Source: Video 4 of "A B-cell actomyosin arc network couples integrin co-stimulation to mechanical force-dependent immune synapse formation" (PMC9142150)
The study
The authors use super-resolution imaging of mouse primary B cells and the mouse A20 B-cell line to ask how actin is organised where a B cell contacts an antigen-like surface, and whether binding of the integrin LFA-1 to its ligand ICAM-1 affects this.

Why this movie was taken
It belongs to the part asking which type of actin nucleator builds the actin structures at the synapse. Most other movies use F-Tractin, a reporter that binds actin filaments; here the A20 cell instead expresses actin monomer fused to the fluorescent protein mEOS, which must be built into filaments to label them. The cell sits on glass coated with anti-IgG (engages the B-cell receptor) and ICAM-1. Single panel, Airyscan, one frame every 1.8 s for 70 s; clock in min:s; scale bar 5 µm. Green and magenta are shown, but the caption does not explain them; mEOS converts from green to red, so magenta may be converted mEOS-actin (unsure). No drug treatment is mentioned.

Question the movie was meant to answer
Where in the cell's contact area does mEOS-labelled actin appear, in what form, and how does it change over time?

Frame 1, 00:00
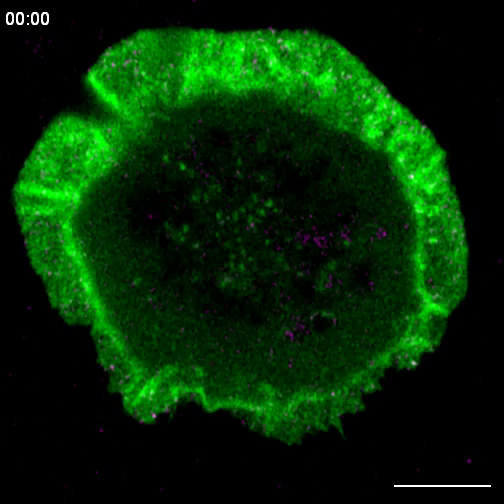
The A20 B cell has spread over an antigen-like surface and built a synapse, with anti-IgG engaging its B-cell receptors and ICAM-1 available to LFA-1. Work on immune synapses describes an outer branched network nucleated by Arp2/3 (the dSMAC), a middle zone of contractile actomyosin arcs made largely by formins (the pSMAC), and an actin-poor centre (the cSMAC). Retrograde flow carries actin and receptors inward. Tagged actin monomers test nucleator type because, in other cells, formins incorporate them poorly while Arp2/3 networks accept them. Absence of label is therefore not absence of filaments.

Here the cell is already well spread, about 23 µm across, and mEOS-actin is concentrated in a peripheral lamellipodium-like band. The band is broad, about 3–4 µm, along much of the rim and narrower where the margin is jagged and spiky, probably reflecting uneven protrusion. Bright radial streaks and a sharp inner border suggest folds or denser actin. Inside it, the presumed pSMAC carries only dim, diffuse label without clear arcs, perhaps mostly unpolymerised monomer; the centre holds small puncta, possibly actin patches. The second channel marks scattered rim specks and central clusters, which may be converted mEOS but cannot be assigned. One frame cannot show flow or turnover.

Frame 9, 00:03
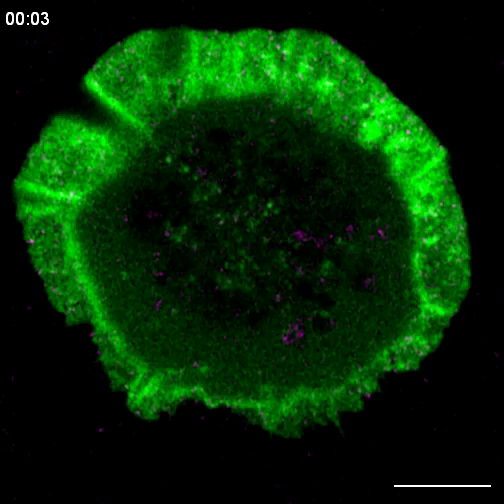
The cell is remodelling its branched outer network within seconds while keeping the band itself in place, as expected if actin assembly at the rim is roughly matched by disassembly at the inner border. The clearest change is at the cleft between two lobes: it widens, and the mEOS-actin-rich edge along one side extends inward. The lamellipodium is probably retracting or folding there, perhaps because protrusion locally loses to inward pull. On the next lobe, the paired radial streaks splay apart into a V, which fits a shifting membrane fold better than a rigid bundle. The jagged margin opposite the broad band pulls back slightly, by about 0.4 µm at its tip.

A patch near the band's inner border brightens almost in place, suggesting local compaction or folding; inward flow cannot be tracked over this interval. The presumed pSMAC still lacks labelled arcs. Some central puncta persist while others change, hinting at rapid turnover or movement in and out of focus.

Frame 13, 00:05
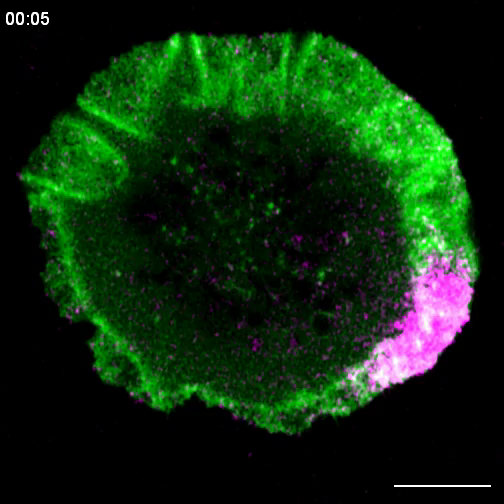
The cell itself has not suddenly recruited a new protein here. A stretch of its peripheral network about 8 µm long has almost certainly been photoconverted, because the second channel jumps from scattered specks to a nearly solid block across the full band, too confined for assembly. This supports converted mEOS-actin as that channel's main signal, though the earlier central clusters could still be background.

The marked actin falls steeply at the band's inner border, so most is probably filament-bound in the branched network. Specks in the presumed pSMAC are sparse but graded: next to the patch they are three to four times denser than near the opposite rim. That is what a puff of converted monomer spreading through the cytosol would give, although the illuminated area's shape is unknown.

Elsewhere, the lobe cleft narrows and paired radial streaks appear around dark gaps, fitting new lamellipodial folds or splits. The margin at the marked patch fills out by roughly 0.7 µm. The outline moves about five times further than in a usual 1.8 s step, so the conversion pulse probably paused imaging for several seconds that the clock does not count.

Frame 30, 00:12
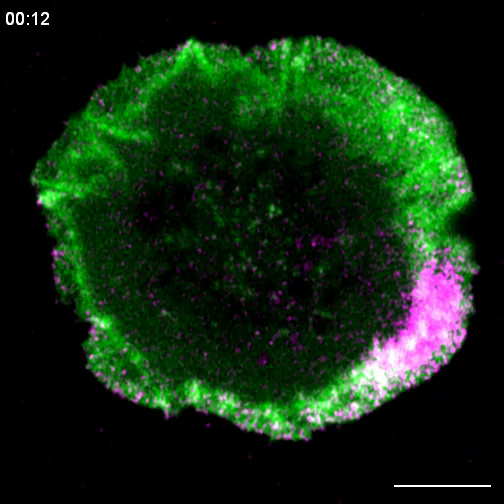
The cell is rebuilding its outer network from the edge, and the marked patch shows it. Converted mEOS-actin, which filled the band to the margin, now sits behind a fresh rim about 0.5–1 µm wide of mostly unconverted actin. Its inner border has hardly moved. The simplest reading is new subunits adding at the membrane and pushing older filaments inward, with filaments at the inner border disassembling about as fast. Over 7 s this implies a few µm/min, perhaps less, because an unusually large outline jump at 00:10 hints at lost time.

Converted specks meanwhile build up along the rim in a graded way: strongly beside the patch, more weakly farther round, and hardly at all on the opposite stretch, where the edge is retreating. The speck gradient across the interior flattens at the same time. Freed converted monomers are probably diffusing through the cytosol and being reused where filaments grow, as shown with photoconverted actin in macrophage podosomes (PMC3038862). Stray conversion by imaging light would not readily favour the patch's neighbours. This fits Arp2/3 assembly but does not prove it.

The margin also remodels: a notch about 1 µm deep opens beside the patch, the lobe cleft closes, and one pair of radial streaks merges into a peak as the adjacent edge retracts, probably through folding or local pulling. The presumed pSMAC still shows no labelled arcs.

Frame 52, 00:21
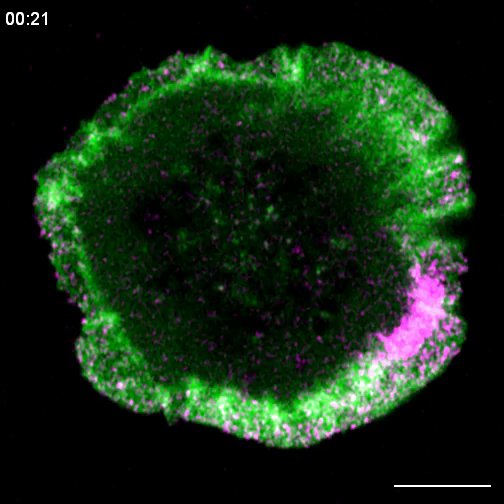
The outer actin network keeps treadmilling, and the marked cohort now behaves like a belt fed at the membrane and dismantled inside. The mixed rim beyond the converted mEOS-actin widens steadily to roughly 1.5–2 µm, while the patch thins from its outer face. Its front recedes about 1 µm from the margin in 9 s, or roughly 6 µm/min. The inner border still hardly advances, so filaments are probably carried to it and depolymerised there. Bleaching would not erode one face selectively. No labelled band enters the presumed pSMAC, so these filaments do not visibly feed arcs there, although formin-built filaments could exclude mEOS-actin.

Opposite the patch, the old broad, folded band clears to about half its width. A bright line gathers along part of its inner border, with a speckled new rim outside. Filaments there may be compacting or folding; a contractile arc cannot be excluded. The notch beside the patch persists, and a second cleft opens late on the next lobe, probably through local retraction or folding.

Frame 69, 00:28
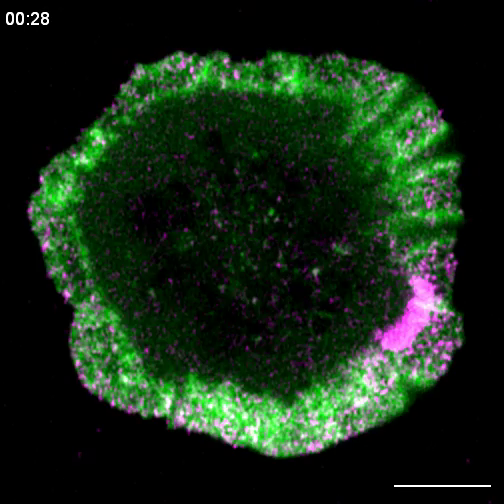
The marked branched network is still being carried to the band's inner border and dismantled there. The converted mEOS-actin patch thins from about 2 to 1.4 µm, again from its outer face, which recedes about 0.5 µm in 7 s (4–5 µm/min, similar to before). Its inner border stays put and no labelled band enters the presumed pSMAC. What remains is still dense rather than diluted by new subunits, favouring transport and disassembly at the border over exchange throughout, although display saturation could hide some dimming.

Opposite the patch, the edge stops retreating and speckled, newly built network carrying converted actin now fills in behind it. The bright inner line keeps its brightness but stands out less, falling from about 2 to 1.6 times the band outside it, and it holds less converted actin than that band. It is therefore probably older network being compacted and cleared, but a contractile arc still cannot be excluded.

Spreading is uneven. The margin beyond the notch retracts about 0.5 µm, with radial streaks and dark gaps multiplying, probably as slack lamellipodium folds, while the deep cleft there fills in. A new notch opens late on the patch's other side; the rim next to the opposite stretch advances 0.3–0.4 µm.

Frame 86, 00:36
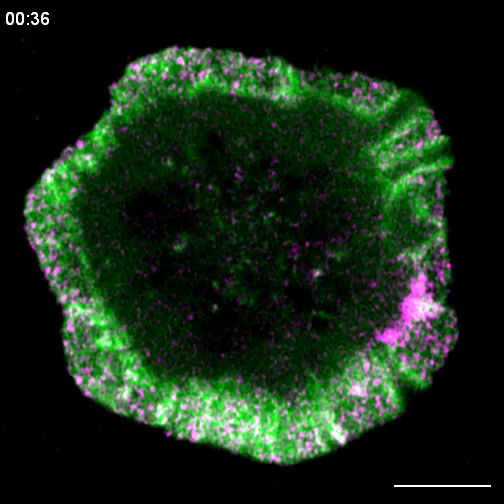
The marked branched network is nearly dismantled: the converted mEOS-actin thins from about 1.4 to about 1 µm, breaks up at its ends and narrows to a neck in one place. Its inner border still stays put and no labelled arc appears inside, further evidence for disassembly there. Erosion is now uneven. A bulge mixing converted and unconverted actin persists where a bright radial streak runs in from a small dent in the patch's own margin, probably because the lamellipodium folds there or its flow is locally slower. The original notch, 3–4 µm away, fills in.

On the folded side beyond the notch, the cell retracts its margin by up to 0.8 µm, while the opposite and adjacent rims advance 0.3–0.5 µm. A bright central punctum holds position, so this is uneven spreading, not drift. The folded band also loses its inner, mostly unconverted network, leaving sharp curved lines and deeper gaps. Old network is probably disassembling faster than the retracting edge replaces it, as slack membrane gathers into folds.

The newer notch on the patch's other side deepens into a cleft about 1 µm long.

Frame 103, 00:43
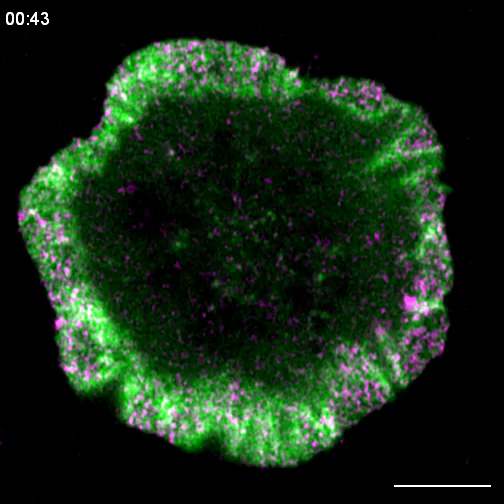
The cell has now replaced almost all of the actin network marked near 00:05. Converted mEOS-actin first breaks at its neck; the smaller piece shrinks to a single punctum at the inner border and is gone by 00:43. The larger shrinks to about 0.7 µm at the inner end of the bright radial streak, probably a fold, where erosion was slowest. A band about 3 µm wide has thus turned over in roughly 40 s, or 4–5 µm/min, matching the earlier front speeds. Mixed actin now fills the former patch, and no labelled band or arc has appeared in the presumed pSMAC. This supports steady treadmilling of a probably Arp2/3-built network, though formin arcs could be invisible to this label.

The cell keeps protruding unevenly. Rims opposite the folds and patch advance 0.3–0.5 µm, while the folded margin retracts by a similar amount and the margin around the former patch by up to 0.8 µm. The separate streaks beyond the notch converge into one wedge as their gaps fill, probably folds merging. The cleft on the patch's other side nearly closes, and two new ones open along the previously smooth rim.

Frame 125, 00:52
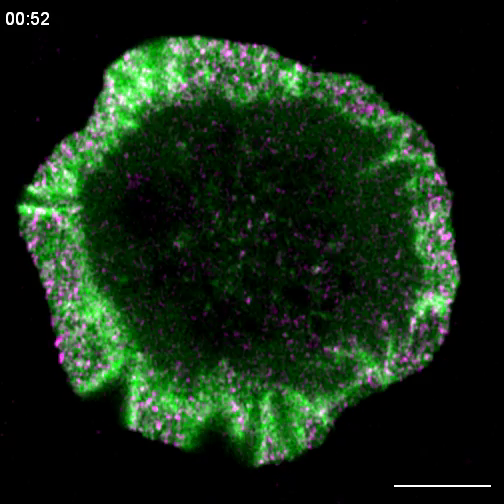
The cell finishes dismantling the network marked near 00:05. The last dense piece of converted mEOS-actin shrinks at the inner border to a small punctum by 00:50 and is gone by 00:52. Converted specks persist around the rim, so general bleaching cannot explain this. Nothing continues inward as a labelled band, again favouring local disassembly.

Next to it, the branched network now thins faster than it is rebuilt. A margin that was already drawing back retracts a further 0.8 µm, at roughly 5–6 µm/min, while the network behind it dims from its inner side. The band there narrows from about 4 to 2 µm, and to about 1 µm at its thinnest, with thin oblique strands. Assembly at the membrane has probably faltered while disassembly continues. The strands look more like remnants or folds than stable arcs, though this is uncertain.

Elsewhere, the neighbouring lobe develops radial streaks and dark gaps as its notch deepens, while across the cell a sharp bright-and-dark crease spans the band by 00:48 and persists, probably a new membrane fold. The rim beside the shrinking streaked wedge advances about 0.4 µm, so protrusion remains local.

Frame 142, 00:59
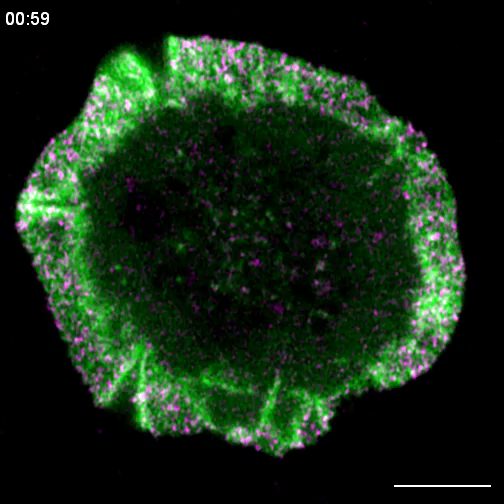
The cell is patching weak stretches of its branched outer network by renewed assembly at the membrane, while losing coverage elsewhere. In the streaked lobe, the notch first fills with dim label by 00:55 as its flanks pull back up to 0.7 µm. A bright rim containing converted mEOS-actin then forms across it. This leaves an actin-poor window behind the new rim, bordered inside by a curved line about 2.5 µm long. The line is probably old network outlasting its surroundings, or a fold; its persistence to 00:59 means an arc cannot be excluded.

Most of the thinned margin beyond the cleft's far side refills with dense mixed actin, and its oblique strands vanish, favouring remnants or folds over stable arcs. A narrow neck stays thin. The streaked wedge also dissolves into a more even band.

Across the cell, a new cleft begins as a dim slit at 00:54 and deepens to about 3 µm, nearly severing the band, probably through local retraction or membrane lifting off the glass.

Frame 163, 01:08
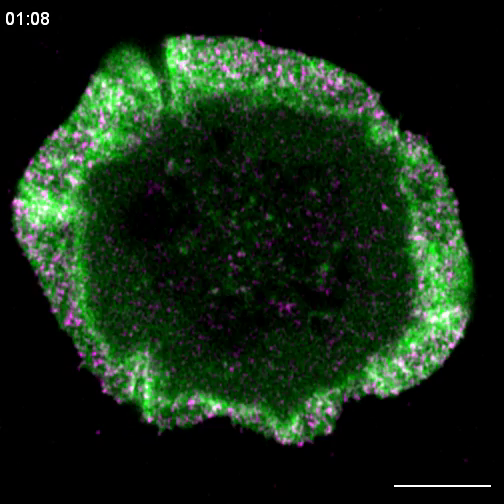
The cell now loses the old network it had left behind the rebuilt rim. In the streaked lobe, the curved inner line and the radial streak beside it fade by about 01:04. The actin-poor window then opens into the presumed pSMAC, leaving a strip about 1 µm deep. The line was therefore most likely old network or a fold, not a lasting arc. The strip's margin also retracts by up to 0.8 µm, so membrane assembly there sustains a thin band without restoring its depth. The neighbouring flank thins too, as its edge pulls back about 0.5 µm and its cleft fills.

Elsewhere, the slit between paired streaks closes into one dense patch, probably a fold collapsing. The cleft across the cell narrows, while the opposite rim advances about 0.4 µm. Part of that advancing edge is dim and smooth, perhaps lifting off the glass.

mEOS-actin, including converted specks, remains concentrated in the peripheral band, with no labelled arcs inside. This fits an Arp2/3-type network turning over locally, but cannot rule out formin-built filaments.

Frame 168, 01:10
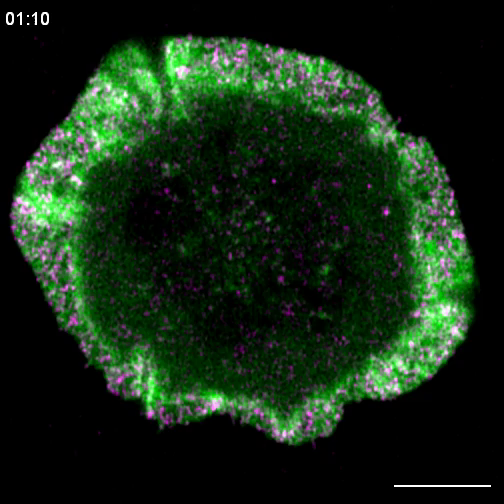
In this last 1.8 s step, the cell keeps turning over its branched outer network without reorganising the synapse. The clearest change is along the already thinned band. Its inner border recedes toward the margin by about 0.3 µm, while the nearby margin pulls in by a similar amount next to the paired streaks. Disassembly inside and weak protrusion outside are probably narrowing the band together, though one step this small is only suggestive. The paired streaks move slightly with the retracting edge and the gap between them partly fills, more like a shifting fold than a fixed bundle. On the opposite rim, the dim, smooth edge gains a darker indentation, perhaps a new cleft or membrane lifting off the glass.

To the end, mEOS-actin, including converted specks, stays mainly in the peripheral band, with small central puncta and no labelled pSMAC arcs. This supports a rapidly treadmilling, probably Arp2/3-built rim, but leaves poorly labelled formin filaments inside untested.

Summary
The A20 B cell maintains an actin-rich outer band at its synapse by continually rebuilding it. Subunits are probably added at the membrane, network flows inward, and filaments are lost at a nearly fixed inner border.

At 00:00 the cell is already spread, with mEOS-actin concentrated in a peripheral band, small puncta in the centre and only dim, diffuse label between. By 00:05 a stretch of band about 8 µm long has almost certainly been photoconverted, providing a marked cohort; imaging probably paused for this. By 00:12 a fresh rim separates the cohort from the margin. The cohort then thins from its outer face at roughly 5 µm/min, is narrow and breaking up by 00:36, and is gone by 00:52. Converted specks meanwhile spread round the rim, first beside the patch and last on the opposite stretch, probably as recycled monomer.

Clefts and folds come and go throughout, and after 00:43 parts of the band thin and partly recover. Yet advance and retreat cancel across the cell: its contact area stays within about 1% of its mean, near 385 µm², to 01:10.

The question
MEOS-actin appears mainly in a peripheral, lamellipodium-like band (the presumed dSMAC), with small puncta in the centre and no clear, lasting arcs in the presumed pSMAC. Location and form are answered clearly, at 00:00 and 01:10. Turnover is also well supported: the marked cohort at 00:12, 00:36 and 00:52 shows a band about 3 µm wide replaced in about 40 s.

Nucleator type is answered only partly. A companion A20 cell from the same study, on the same coating but expressing F-Tractin, shows many concentric arcs inside a similar outer band. Arcs missing here are thus probably unlabelled rather than absent, although that is another cell imaged by a different method. In T cells, weak arc labelling by GFP-actin was likewise put down to formins using modified monomers inefficiently (PMC5560663). The pattern fits an Arp2/3-built band and formin-built arcs, but with no inhibitor here, formin-built filaments inside the band remain possible.

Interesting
1. The network ends at a sharp inner border where the marked cohort vanishes. Cofilin-driven severing, or myosin pulling, could act there. I am fairly confident of local loss, though filaments could also leave the focal plane. Test: image cofilin and myosin IIA with mEOS-actin, perturb each, and acquire z-stacks.

2. Converted specks in the interior are graded away from the patch at 00:05 and nearly even by 00:16, but the opposite rim, retreating until about 00:21, fills mainly after that. Monomer may cross the cell within seconds and then wait for local assembly. Confidence is moderate, since distance and edge movement vary together and imaging light could contribute. Test: convert a region in jasplakinolide-stabilised cells, include unconverted controls, and time arrival against distance and protrusion.

3. The band thins where the margin retracts (00:52 and 01:10), while other rims advance and total area holds. Local Arp2/3 activation may falter there, integrin adhesion may fail, or limited membrane may force one edge to yield to another. Confidence is low on cause. Test: image WAVE complex and LFA-1 alongside membrane–glass distance by interference reflection, and compare glass with and without ICAM-1.

